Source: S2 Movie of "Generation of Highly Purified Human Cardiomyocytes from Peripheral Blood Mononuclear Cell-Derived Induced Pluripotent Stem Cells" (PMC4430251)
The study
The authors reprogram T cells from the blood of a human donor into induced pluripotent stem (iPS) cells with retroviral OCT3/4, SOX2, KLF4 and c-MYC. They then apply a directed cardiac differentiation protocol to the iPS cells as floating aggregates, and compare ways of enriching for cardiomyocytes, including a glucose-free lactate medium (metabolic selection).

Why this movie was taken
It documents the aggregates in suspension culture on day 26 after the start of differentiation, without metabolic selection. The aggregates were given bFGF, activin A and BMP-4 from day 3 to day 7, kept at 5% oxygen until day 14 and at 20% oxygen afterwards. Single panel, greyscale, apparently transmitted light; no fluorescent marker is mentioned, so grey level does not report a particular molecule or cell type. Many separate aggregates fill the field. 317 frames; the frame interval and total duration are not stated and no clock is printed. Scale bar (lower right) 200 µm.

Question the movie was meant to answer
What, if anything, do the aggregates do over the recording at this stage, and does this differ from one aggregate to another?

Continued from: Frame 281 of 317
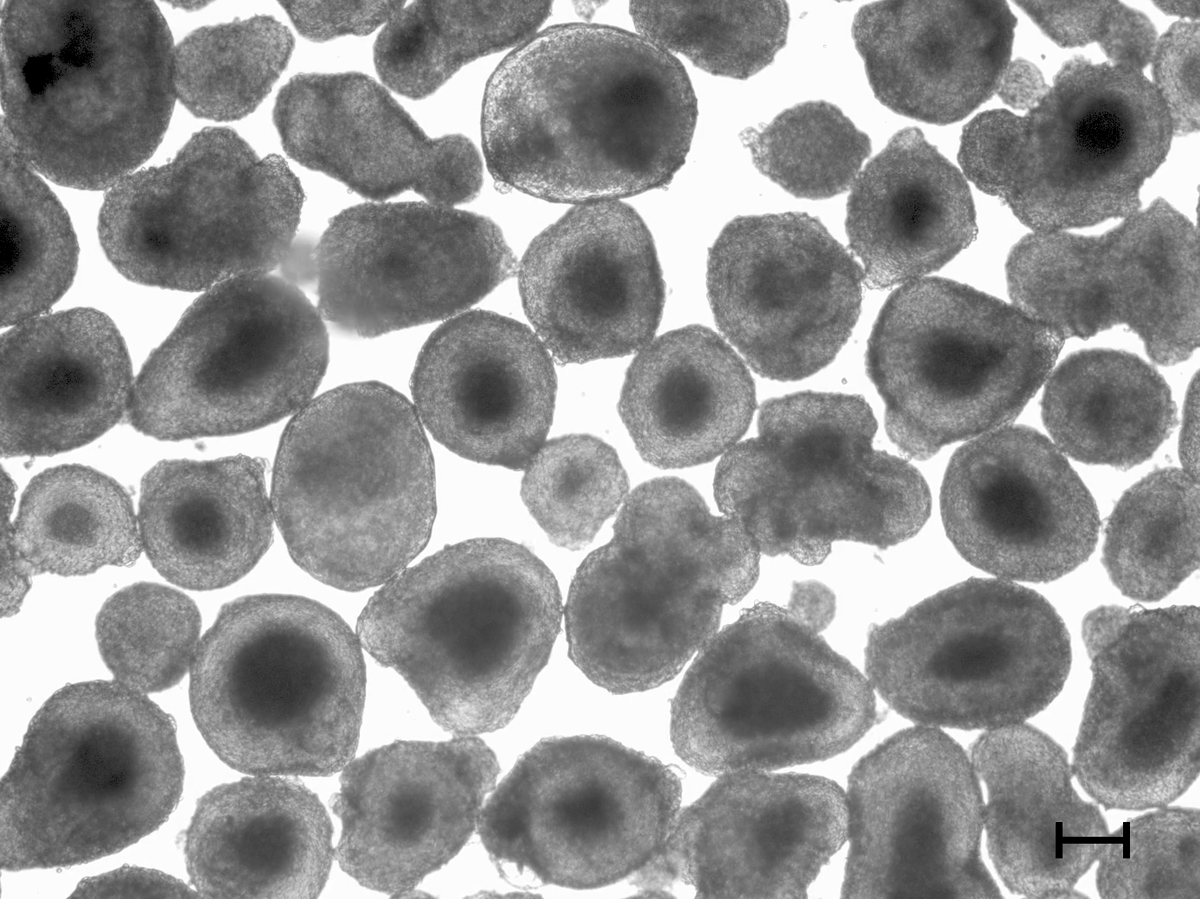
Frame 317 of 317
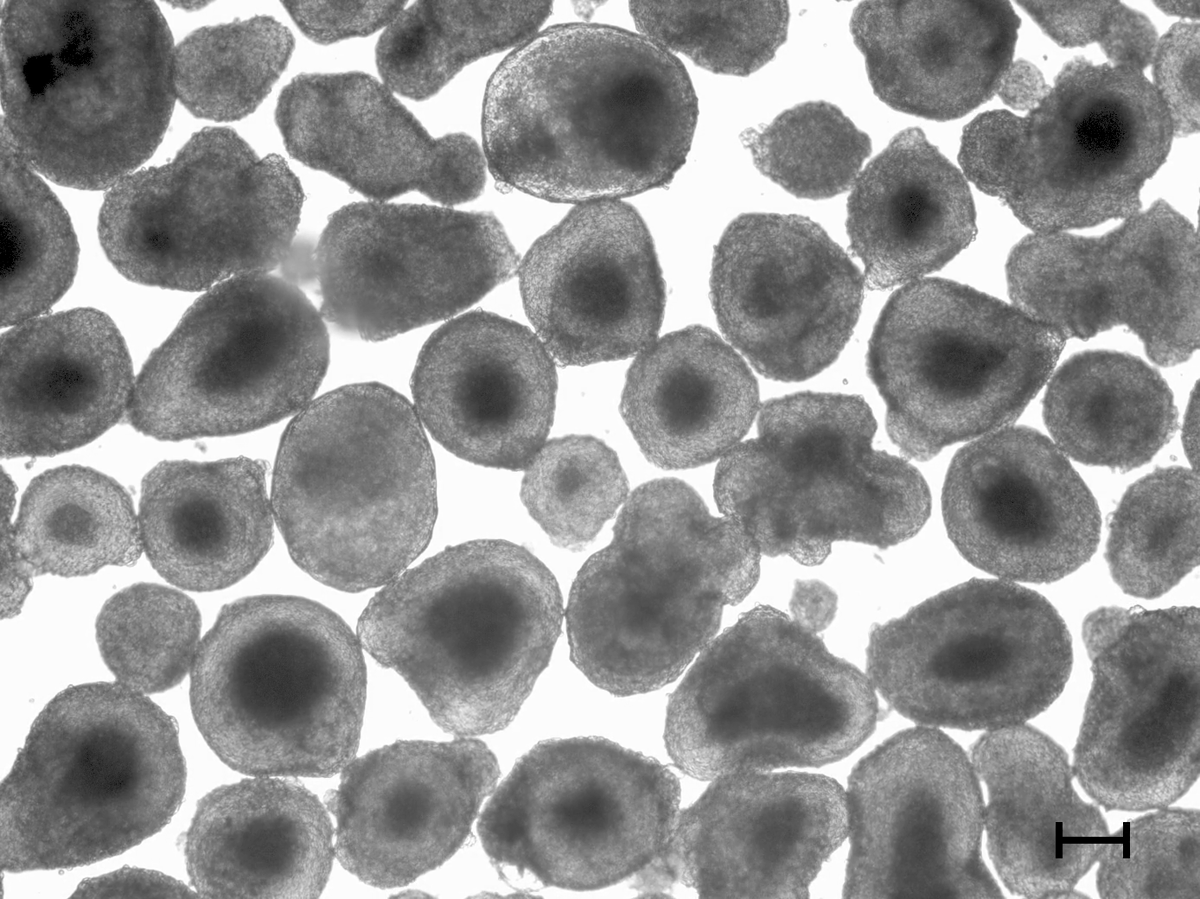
The broad-cored aggregate relaxes, beats again around frame 306 and ends relaxed. Its core spreads back into a wide bean and the lower margin indents again each time, as calcium-driven tension presumably falls and elastic tissue recoils. The right-hand lobed aggregate near the centre beats a second time around frame 294. Both had been silent for over 250 frames, yet now repeat after only about 25, so their pacemakers have restarted rather than fired once.

The elongated aggregate above the cyst, contracting as the interval opened, relaxes to its tapered profile. The teardrop beats after a gap of about 100 frames and the upper-right cored aggregate after 54, both far slower than at the start. The aggregate beneath the broad-cored one still beats every 21 to 22 frames, so frame timing cannot explain the slowing. The deposit-bearing aggregate at the upper-left corner remains silent.

The right-border aggregate and the one under the larger cyst are contracted in the last frame. The movie thus closes with many tissues beating at separate rates, while the two cysts show only slow sliding or passive kicks.

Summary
These aggregates are small tissues derived from T-cell iPS cells, and many of them beat. In cardiac tissue generally, action potentials admit calcium, sarcomeres shorten, gap junctions spread excitation, and elastic tissue recoils. Here at least two dozen of roughly 45 visible aggregates contract and relax repeatedly from the opening frames, usually rising to peak in 3 to 5 frames and recovering in 4 to 8. Each repeats its own deformation: cores slide 20 to 50 µm while outlines change little. Rhythms differ. The upper-right cored aggregate beats 12 times, the cored one at the lower border four times, and the conical one beside the translucent cyst three times. Some stop and restart: the pear-shaped aggregate at the lower left is silent between about frames 96 and 174, and the one beneath the broad-cored aggregate between 37 and 149. The broad-cored and right-hand lobed aggregates beat near the start, then not until after frame 265. The two cysts show no beat of their own. The frame interval is unknown, so rates can be given only in frames.

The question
Answered for behaviour. Unselected aggregates beat spontaneously, and they differ in rate, regularity and pauses. Among non-touching aggregates there is no convincing shared rhythm; near coincidences, such as the lower-left and upper-right aggregates at frames 172 to 201, later separate. Some movement is passive, notably that of the larger cyst near the top, which is pushed whenever the cored aggregate beneath it contracts. The fraction beating is a minimum, because weakly moving aggregates may beat below detection, and some fire as rarely as once in 100 frames or more. Contraction identifies cardiomyocytes only indirectly; cell content, calcium and voltage were not recorded.

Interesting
First, most frequently beating aggregates slow. The upper-right aggregate's interval grows from about 20 to 54 frames and the teardrop's from 22 to about 100; the deposit-bearing aggregate at the upper-left corner lengthens from 22 to 41, then stops after about frame 209. A few hold steady near 22, 35 or 55 frames, so a changing frame rate is not the cause. Cooling on the microscope is a plausible guess, since the beating frequency of human iPS-derived cardiomyocytes rises with temperature (PMC10098744), but individual pacemaker fatigue or medium changes could contribute (moderate confidence in cooling). Recording with logged temperature, then rewarming, would test this.

Second, beating can ratchet passive tissue. The larger cyst jumps roughly 10 µm with each of eight beats of its neighbour, recovers only partly, and ends about 30 µm away (good confidence). The translucent cyst and its small cored neighbour also slide by roughly 50 to 60 µm, but settling or flow may explain much of that. Blebbistatin would separate the causes.

Third, the translucent cyst loses its mottled lower texture by frame 161 and widens about 5% while shortening about 3% in height, which favours rolling over fluid uptake (moderate confidence). Its thin wall may be a non-cardiac epithelium, which is a guess.

Fourth, the aggregate with sharply opaque deposits also beats, so contractile tissue coexists with whatever they are: pigment cells, mineral or dead tissue (low confidence in any). Sectioning with melanin, calcium and cell-death stains would tell.

